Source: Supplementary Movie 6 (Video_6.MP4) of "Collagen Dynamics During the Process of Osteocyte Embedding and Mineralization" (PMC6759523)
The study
The authors use live imaging of fluorescently tagged type I collagen, together with a reporter for cells becoming osteocytes, to follow how bone matrix is assembled and how cells embed in it. Most of the work uses mouse calvarial (skull) bone cell cultures; some imaging is done in living mice.

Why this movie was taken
It is the living-animal counterpart to the culture movies. A 15-day-old GFP-collagen transgenic mouse was deeply anaesthetised, the scalp reflected, and the exposed skull held against a coverslip on an inverted confocal microscope (20x objective with digital zoom). Green is GFP-tagged type I collagen (tag on the alpha2(I) chain); no cell marker is shown. Single panel. Printed labels mark bone collagen on the left and right and suture collagen between them. Seven optical planes, 2 µm apart, were acquired; whether a projection or one plane is shown is not stated. The printed clock runs from 0.00 to 7.00 h over 29 frames, about 15 min apart if evenly spaced (the legend gives a 6.25 h duration). Scale bar 30 µm.

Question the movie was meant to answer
What does collagen look like in the bone and suture regions of a living skull, and what, if anything, changes over several hours?

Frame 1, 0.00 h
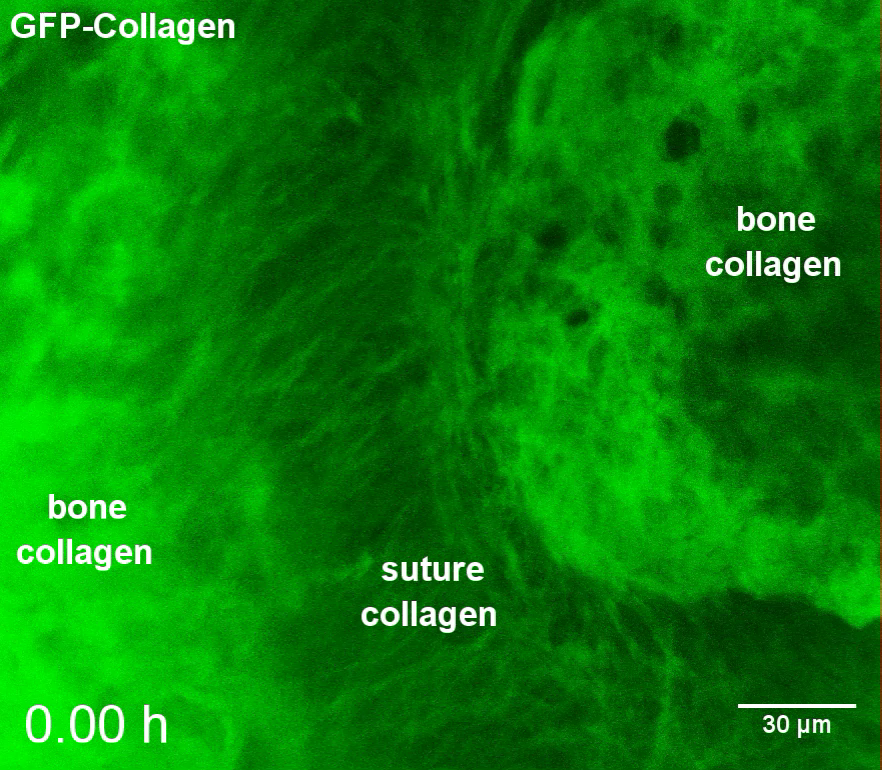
Two growing skull bones meet here at a suture, the fibrous joint that holds them together while letting the skull enlarge. In such joints, osteoblasts lining the bone edges secrete type I collagen as osteoid, which then mineralizes, and some cells become buried in it as osteocytes. Suture fibroblasts and osteogenic precursors maintain the softer tissue between. At 15 days the mouse skull is still expanding, so both matrices should be in active use. GFP on the alpha2(I) chain reports collagen, not cells or mineral, and the experiment asks whether this matrix visibly moves or remodels over hours in a living animal, as it does in culture.

At the start, the two matrices are organised differently. Bone collagen is dense and feltlike, whereas suture collagen forms separate wavy bundles that sweep obliquely across a gap of roughly 60 µm and turn to run along the right-hand bone's edge, an arrangement suited to bearing tension. That bone's matrix is interrupted by rounded voids about 5–10 µm across, probably lacunae of osteocytes or embedding cells, though without a cell marker small vascular spaces remain possible. Fainter voids may lie partly out of focus. Brightness differences between the bones could reflect depth as much as collagen content.

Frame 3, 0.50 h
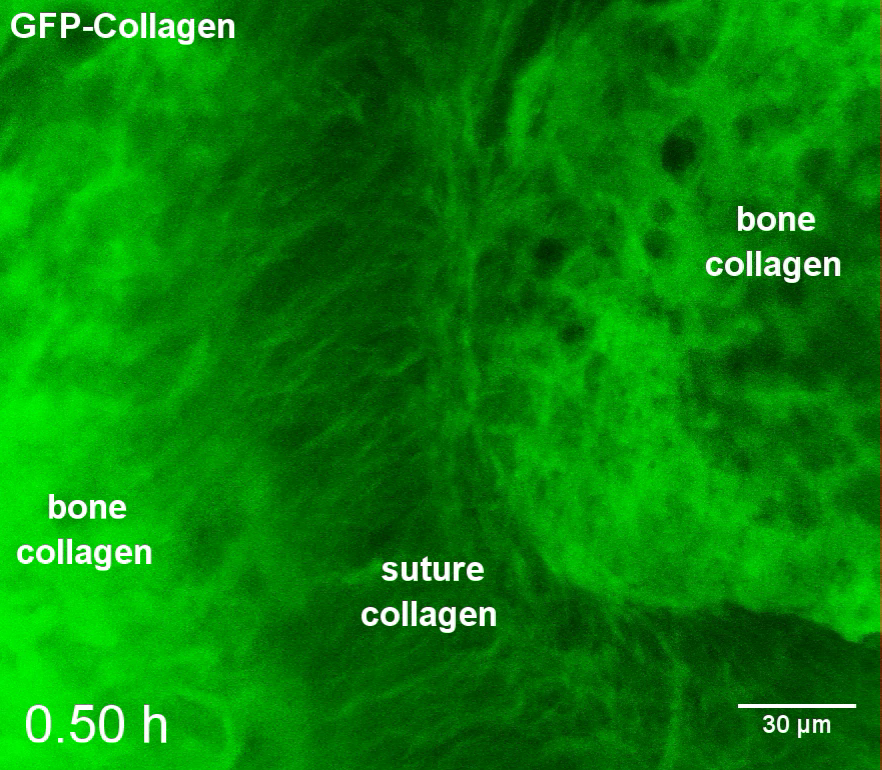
The right-hand bone appears to move as one stiff piece, with no sign that its matrix is being rebuilt. Its dark voids and lower edge shift together by about 4 µm along the suture, in roughly equal steps, while the spacing between voids is preserved. Osteoblast deposition is far too slow to carry a bone edge this far in half an hour, and migrating embedding cells would not keep formation, so the likeliest cause is the skull settling or flexing against the coverslip.

The opposite bone and adjacent suture collagen shift much less. The compliant suture may therefore be taking up a small shear between the plates, although tilt of the skull could produce a similar difference. Two faint voids in the right bone become rounder and clearer while another near its edge fades, which fits a change in depth better than lacunae forming or filling. The wavy suture bundles keep their oblique course, and their altered detail probably has the same cause, so collagen assembly or breakdown cannot yet be inferred.

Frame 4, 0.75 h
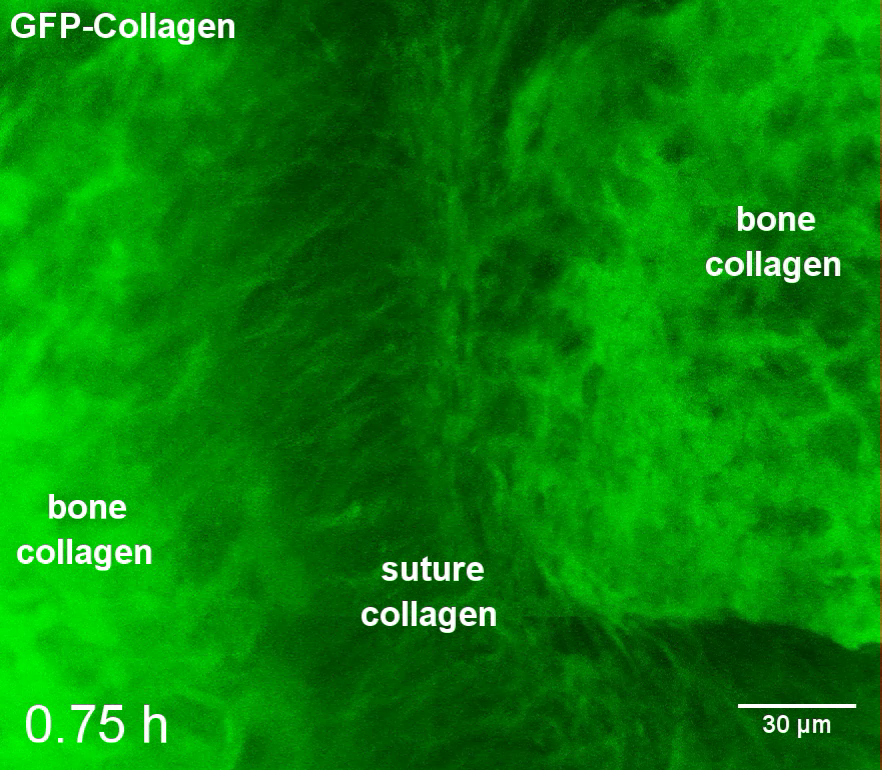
The right-hand bone is now probably being sampled at a different depth, showing another layer of its matrix rather than one rebuilt in 15 minutes. Several rounded voids that were crisp become blurred or vanish together, while deeper inside the bone collagen strands now enclose broader, angular spaces about 10–15 µm across. Cells filling lacunae, or osteoblasts assembling such a mesh, would not be expected to act in such unison so fast.

An elongated void nearer the suture survives and moves with the bone's lower edge by about 2–4 µm in the same direction as before, so the plate is still settling, now probably with tilt. The new spaces may hold osteoblasts or embedding cells in a looser collagen scaffold, though small vascular or marrow spaces are possible.

The opposite bone changes little. The suture bundles keep their oblique course despite altered fine detail, so their overall organisation persists while the plate shifts.

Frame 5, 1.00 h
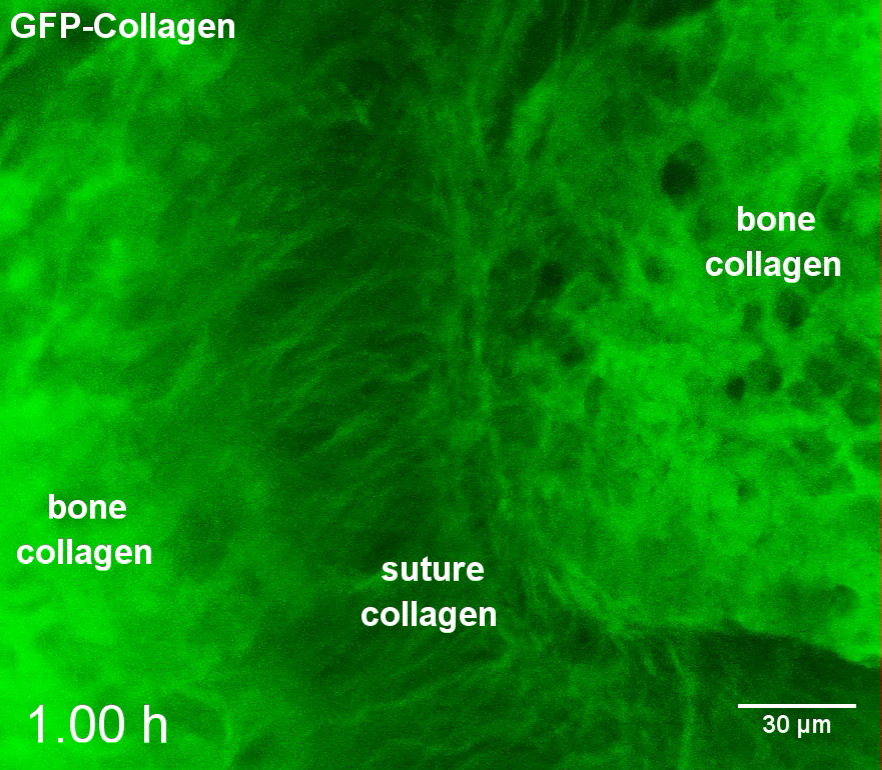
Rounded, sharp-edged spaces about 5–10 µm across are clear again in the right-hand bone, so its cell-sized cavities were probably never filled or rebuilt. The largest void and those nearer the suture return with the same spacing they had at 0.50 h. Cells would have to excavate mineralizing matrix at many sites at once within 15 minutes, whereas refocusing explains this easily. The voids are plausibly lacunae housing osteocytes or embedding cells, although GFP-collagen cannot show whether they are occupied.

Deeper in the bone, the sampled layer is not the one seen at the start: a region that was dark then now shows small crisp cavities. The broader mesh seen there at 0.75 h persists and sharpens, with bright collagen walls separating rounded or angular spaces. It is therefore real matrix architecture and not a blur, perhaps a younger, more open scaffold around embedding cells.

The plate is still settling: the elongated void near the suture and the bone's lower edge shift together by roughly 3–5 µm in the same direction. Suture bundles also sharpen, keeping their wavy oblique course and the strands along the bone margin, so refocusing is likelier than new fibre assembly.

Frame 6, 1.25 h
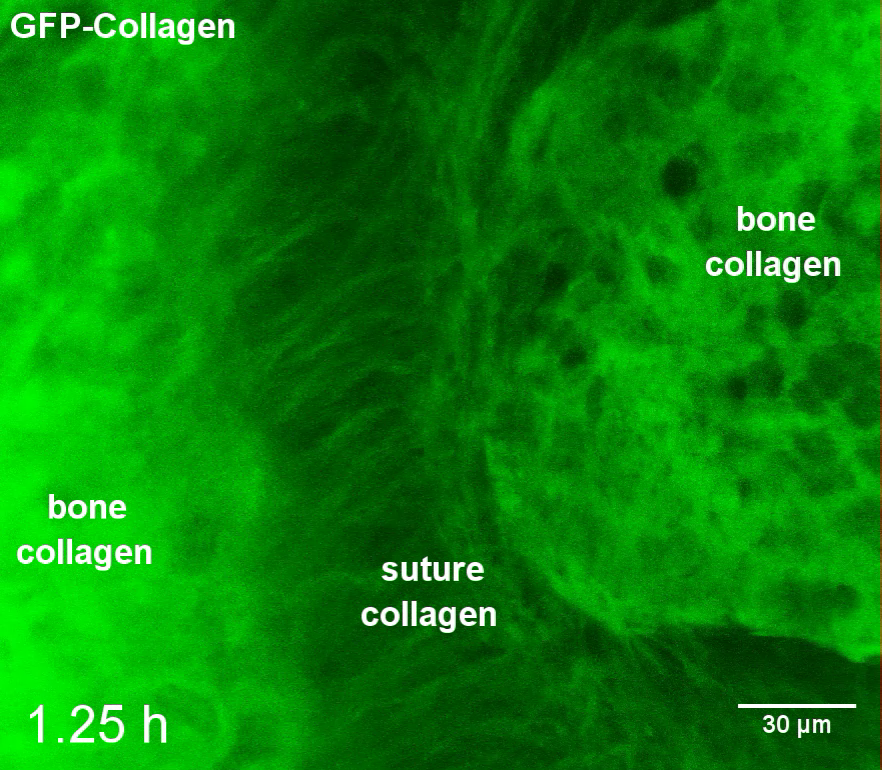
Both bones now show sharper borders with the suture, probably because a slightly different depth is being sampled, not because bone has grown. The right-hand bone gains a smooth, curved margin where strands and bone had blended, and the opposite bone's dense matrix reaches about 10–20 µm further into the gap. Osteoblasts add only micrometres per day, so they could not advance an edge this far in 15 minutes. A bevelled bone edge beneath or above suture collagen would explain it: some strands earlier described as running along the right-hand bone's edge may instead overlap it at another level.

The right-hand bone's largest void, its elongated void and its lower edge hardly move sideways, so its settling has paused. The opposite bone and the suture bundles beside it, until now nearly still, shift about 2–3 µm along the suture, opposite to the right-hand bone's earlier motion. Because this comes in one step with the depth change, the skull probably flexed or was refocused.

The right-hand bone's cavities persist, some with softer contrast, with no sign of filling. Suture bundles keep their oblique course, and strands fan from the bone's lower corner, possibly anchoring there, though contact alone cannot show attachment.

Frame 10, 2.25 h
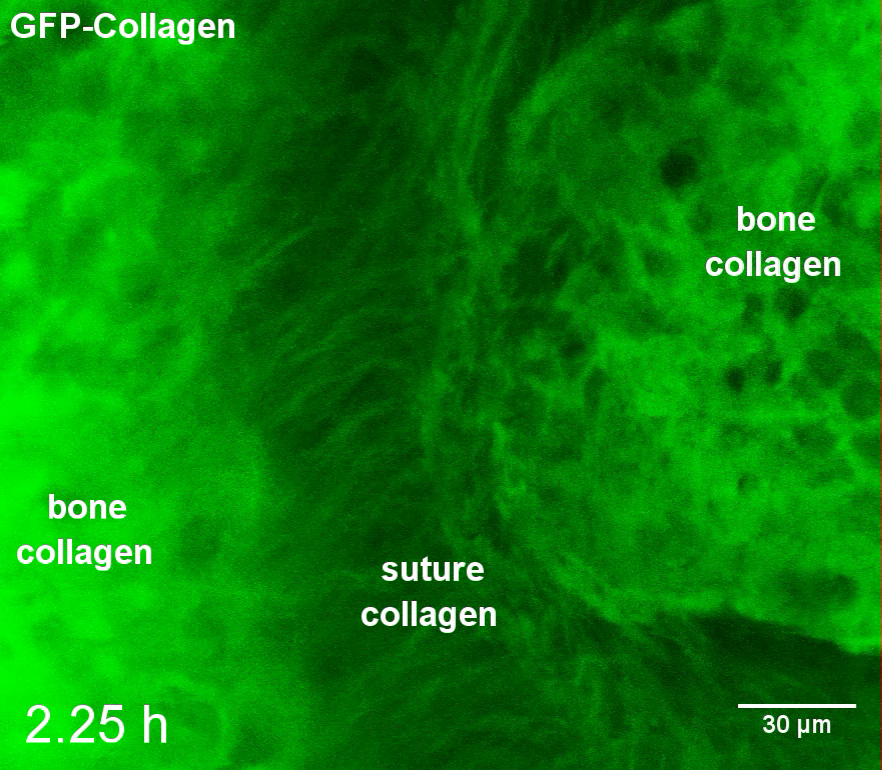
Over this hour the two bones and the suture keep their overall architecture, but the right-hand plate reverses its motion. Its largest void, paired smaller voids and lower edge hold still until about 1.75 h, then move together back along the suture by roughly 2–2.5 µm, opposite to the drift of the first hour. The opposite bone creeps just under 1 µm the other way, and the oblique bundles between them barely move, so the suture again absorbs a small shear. A stiff plate that stops and turns back fits mechanical relaxation or flexing of the skull; osteoblast deposition would not reverse.

The right-hand bone's smooth margin gradually gives way to wispy strands, and cavities near it appear divided by thin collagen partitions. Osteoblasts could be remodelling that edge, but a slightly different depth is likelier: the elongated void near the lower edge softens while several cavities deeper in the bone sharpen. Those cavities have stayed identifiable for an hour, as expected of lacunae in stiff matrix, with no clear filling. The strands may be fibres linking suture to bone, but their continuity is unproven.

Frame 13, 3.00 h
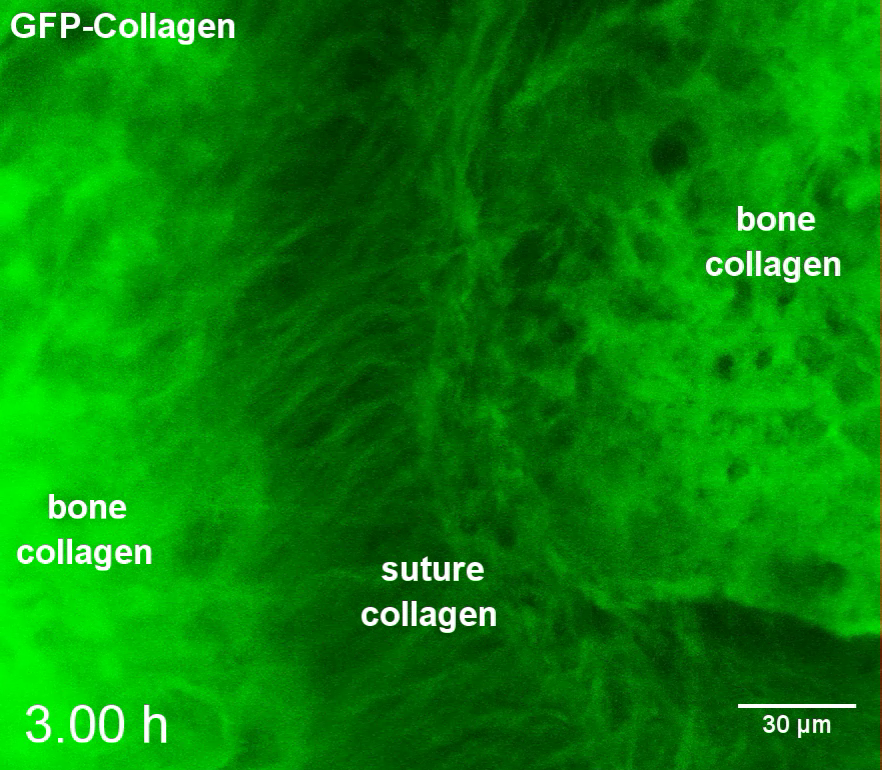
The right-hand bone keeps moving back along the suture as a stiff plate, now edging toward the suture as well. Its largest void, paired voids, elongated void and lower edge travel together by about 4 µm in all, in fairly even steps. The sideways part, roughly 2 µm, appears mainly after 2.50 h. The opposite bone moves slightly less than 1 µm toward the suture from its own side, and the oblique bundles shift by about as little. The plates have thus begun to approach each other, by about 3 µm, so the suture is probably taking slight compression as well as shear. The tissue's fibres show no clear buckling or tightening, so the frames do not show whether suture tissue pulls the bones or is passively squeezed.

The largest void broadens, with a dark core inside a paler rim, while a small cavity above the pair shrinks and the smooth upper bone margin fades. Such opposite changes in neighbouring lacunae favour a tilted plate sampled at shifting depth over cells resorbing or filling matrix. Clearer suture arcs probably have the same cause, leaving no convincing collagen assembly or loss.

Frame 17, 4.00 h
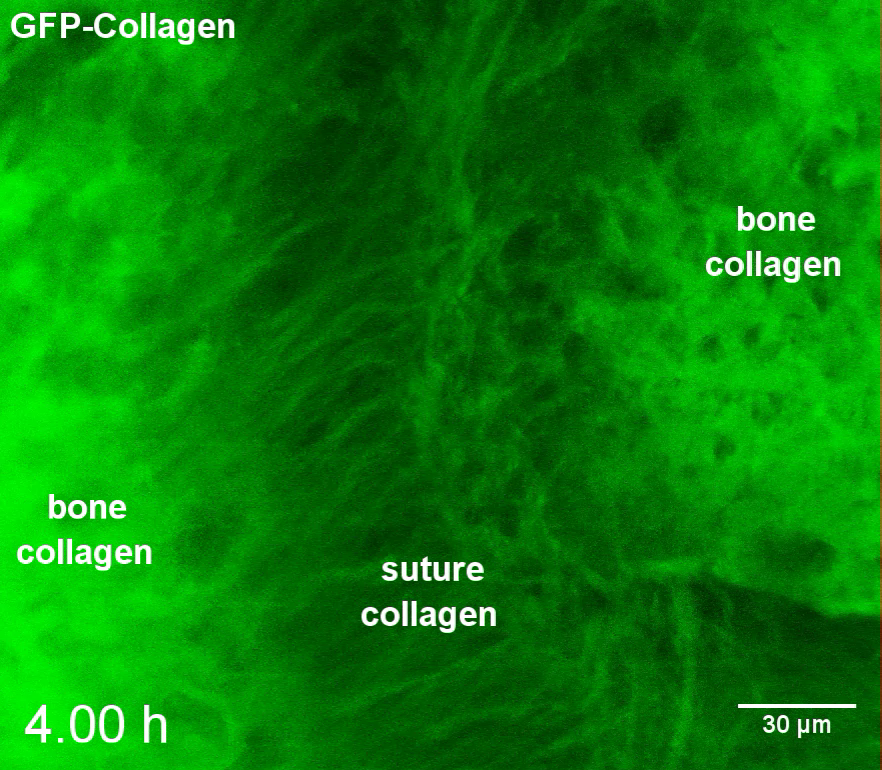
The right-hand bone keeps drifting as a stiff plate, along the suture and toward the opposite bone. Its paired voids, the small cavity below them, the elongated void and the lower edge all move together by about 6 µm, in fairly steady steps, with about half as much motion across the suture as along it. The opposite bone comes about 1 µm to meet it and slides about 1 µm the other way along the joint. The gap between bone landmarks therefore shortens by about 4 µm while the two plates shear past each other. The central suture bundles scarcely move, so the compliant suture takes up the difference without clear buckling. Osteoblasts adding matrix cannot carry buried lacunae closer together; flexing of the skull or a pull by the suture tissue could.

Both bones' dense matrix now gives way to dimmer, fibrous tissue near the suture, the reverse of the apparent advance at 1.25 h. Resorption across two margins within an hour is implausible; a new depth through bevelled edges fits better. The largest void and one of the pair lose contrast for the same reason, without evidence of filling.

Strands below the right-hand bone's lower edge become clearer and meet it steeply. They could be anchoring, Sharpey-like fibres, though their insertion is not resolved and they were probably revealed rather than assembled.

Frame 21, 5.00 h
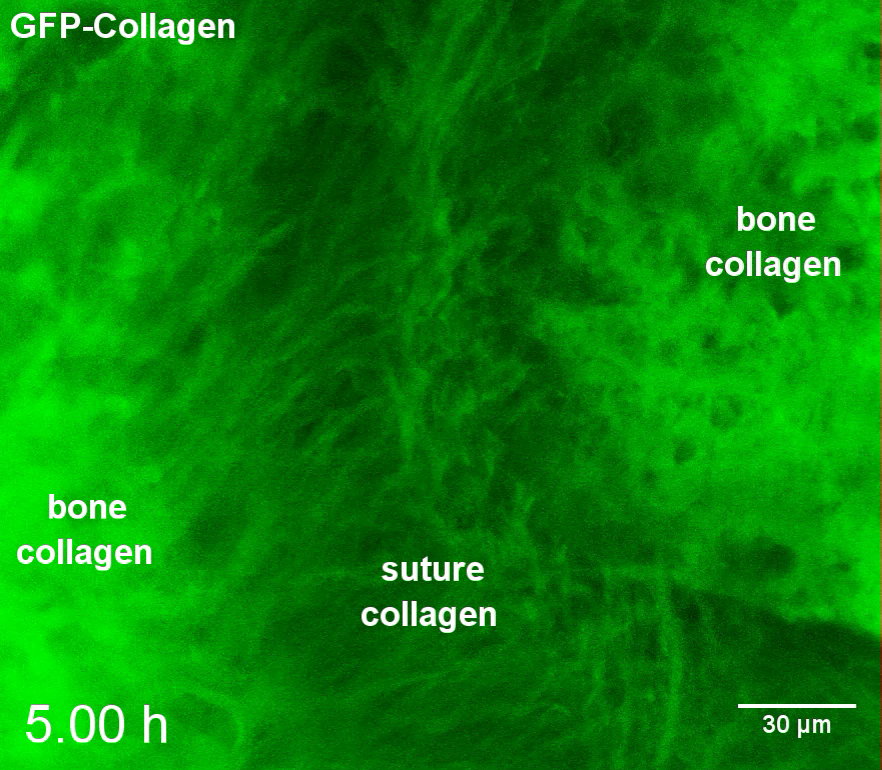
The two bones close on each other across the suture. In the right-hand bone, the paired voids, a cavity below them and the elongated void near the lower edge keep their spacing as they move together by about 10 µm, in steps of 2–3 µm per frame interval, up from under 1 µm. Its motion along the suture is only 1–2 µm and has changed direction again. The opposite bone moves about 2 µm toward it, so the plates approach by about 12 µm.

Suture bundles share this: those nearest the right-hand bone follow by 5–6 µm, mid-suture ones by 2–4 µm, and those beside the opposite bone go with that bone. This gradient means the collagen network is compressed between stiff plates; whole-skull rotation or tilt cannot explain it while spacing inside the bone is unchanged. Some bundles turn slightly more parallel to the suture, as squeezed oblique fibres should. Active contraction of suture tissue or passive flexing of the skull could each drive this; neither is shown.

The steep strands below the bone move only about 3 µm while the bone just above them travels much further. This weakens the earlier Sharpey-like anchoring idea: they probably pass at another depth, though pivoting remains possible.

The largest void fades and shows faint internal strands as cavities deeper in the bone sharpen, which again favours changing depth over filling or matrix assembly.

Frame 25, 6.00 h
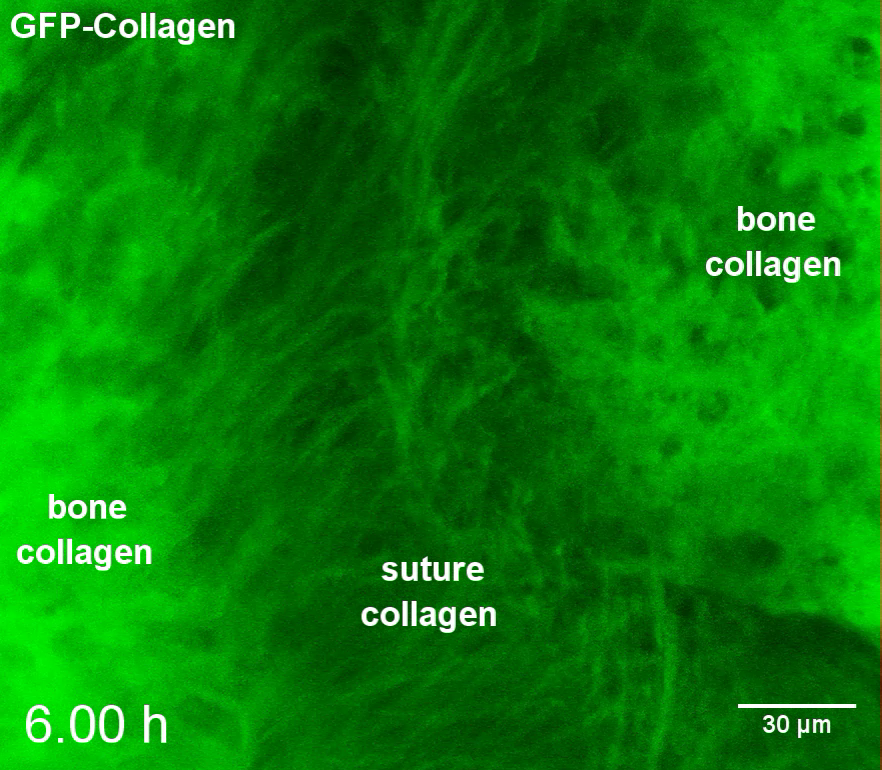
The two bones keep closing on the suture, but much more slowly. In the right-hand bone, the ringed void, the cavity below it and the dark pit above keep their spacing and travel about 3 µm, against 10 µm in the previous hour, with about 1 µm along the suture. The drop is abrupt just after 5.00 h, and steps then tend to shrink. The opposite bone moves a little over 1 µm toward it, and central suture bundles follow the right-hand bone by 1–2 µm, so the suture is still being shortened by about 4–5 µm, without visible fibre buckling. A decelerating approach fits a relaxing joint, whether passive creep of skull and soft tissue or the end of a pull by suture tissue; steady bone growth should not tail off like this.

Cavities far from the suture sharpen, and a dark cleft between two collagen spurs at the bone margin deepens, probably through another small depth change. The ringed void's grainy interior could be procollagen inside a living embedding cell, or matrix just above or below. A row of pits 1–2 µm wide beside it may mark cell processes, but they are unresolved. No filling or new assembly is evident.

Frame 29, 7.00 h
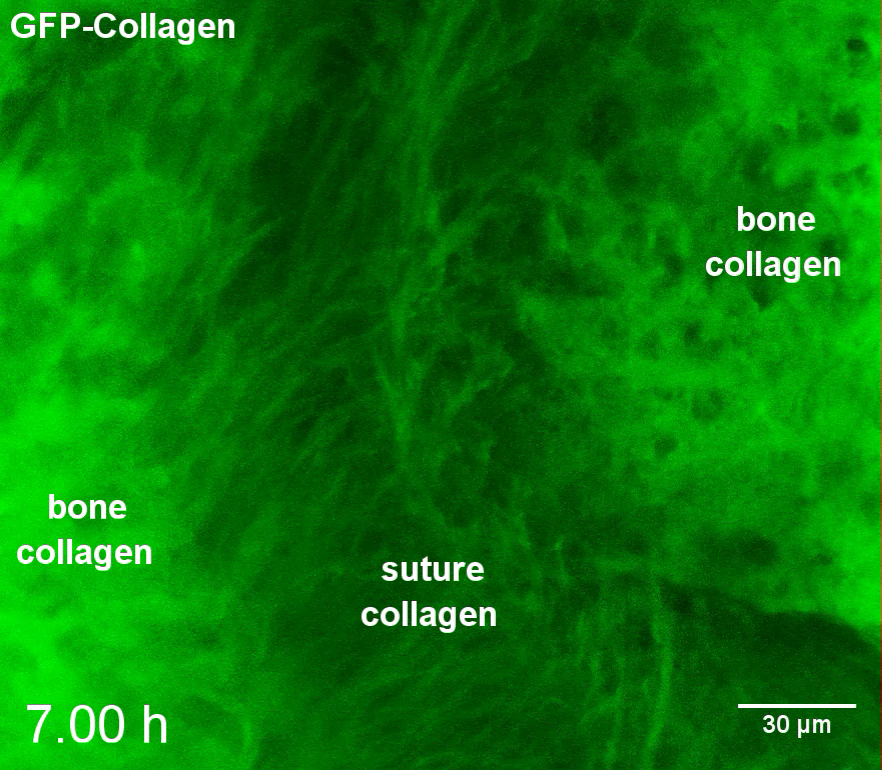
The two bones have almost stopped approaching. In the right-hand bone, the ringed void, the cavity below and the dark pit above shift together only about 1–1.5 µm toward the suture, after 3 µm and 10 µm in the two preceding hours. Central suture bundles follow by about 0.5 µm, and the opposite bone still comes about 0.5 µm the other way. Because the fastest motion came late, simple creep since mounting now looks incomplete: the skull slipped or flexed around 4–5 h, or suture tissue pulled the plates together for a time, and the joint then relaxed.

Bundles in the gap appear steeper, more parallel to the suture than at 4.00 h. Compression should turn oblique fibres this way, but the extra steepening in this last hour is too large for so little motion, so part is probably another layer coming into view. Pits beside the ringed void and dark pit become slightly clearer for a similar reason. They are real gaps in the collagen, but need not hold cell processes.

Over seven hours, lacuna-like cavities remain recognisable in dense bone, and the suture keeps its wavy oblique bundles. Collagen in bones and suture dims together by only about a twentieth this hour, which fits bleaching or depth better than loss. No convincing assembly, resorption or cell embedding is seen. Slow deposition or cell-driven fibre movement smaller than the drift and depth changes could still go undetected.

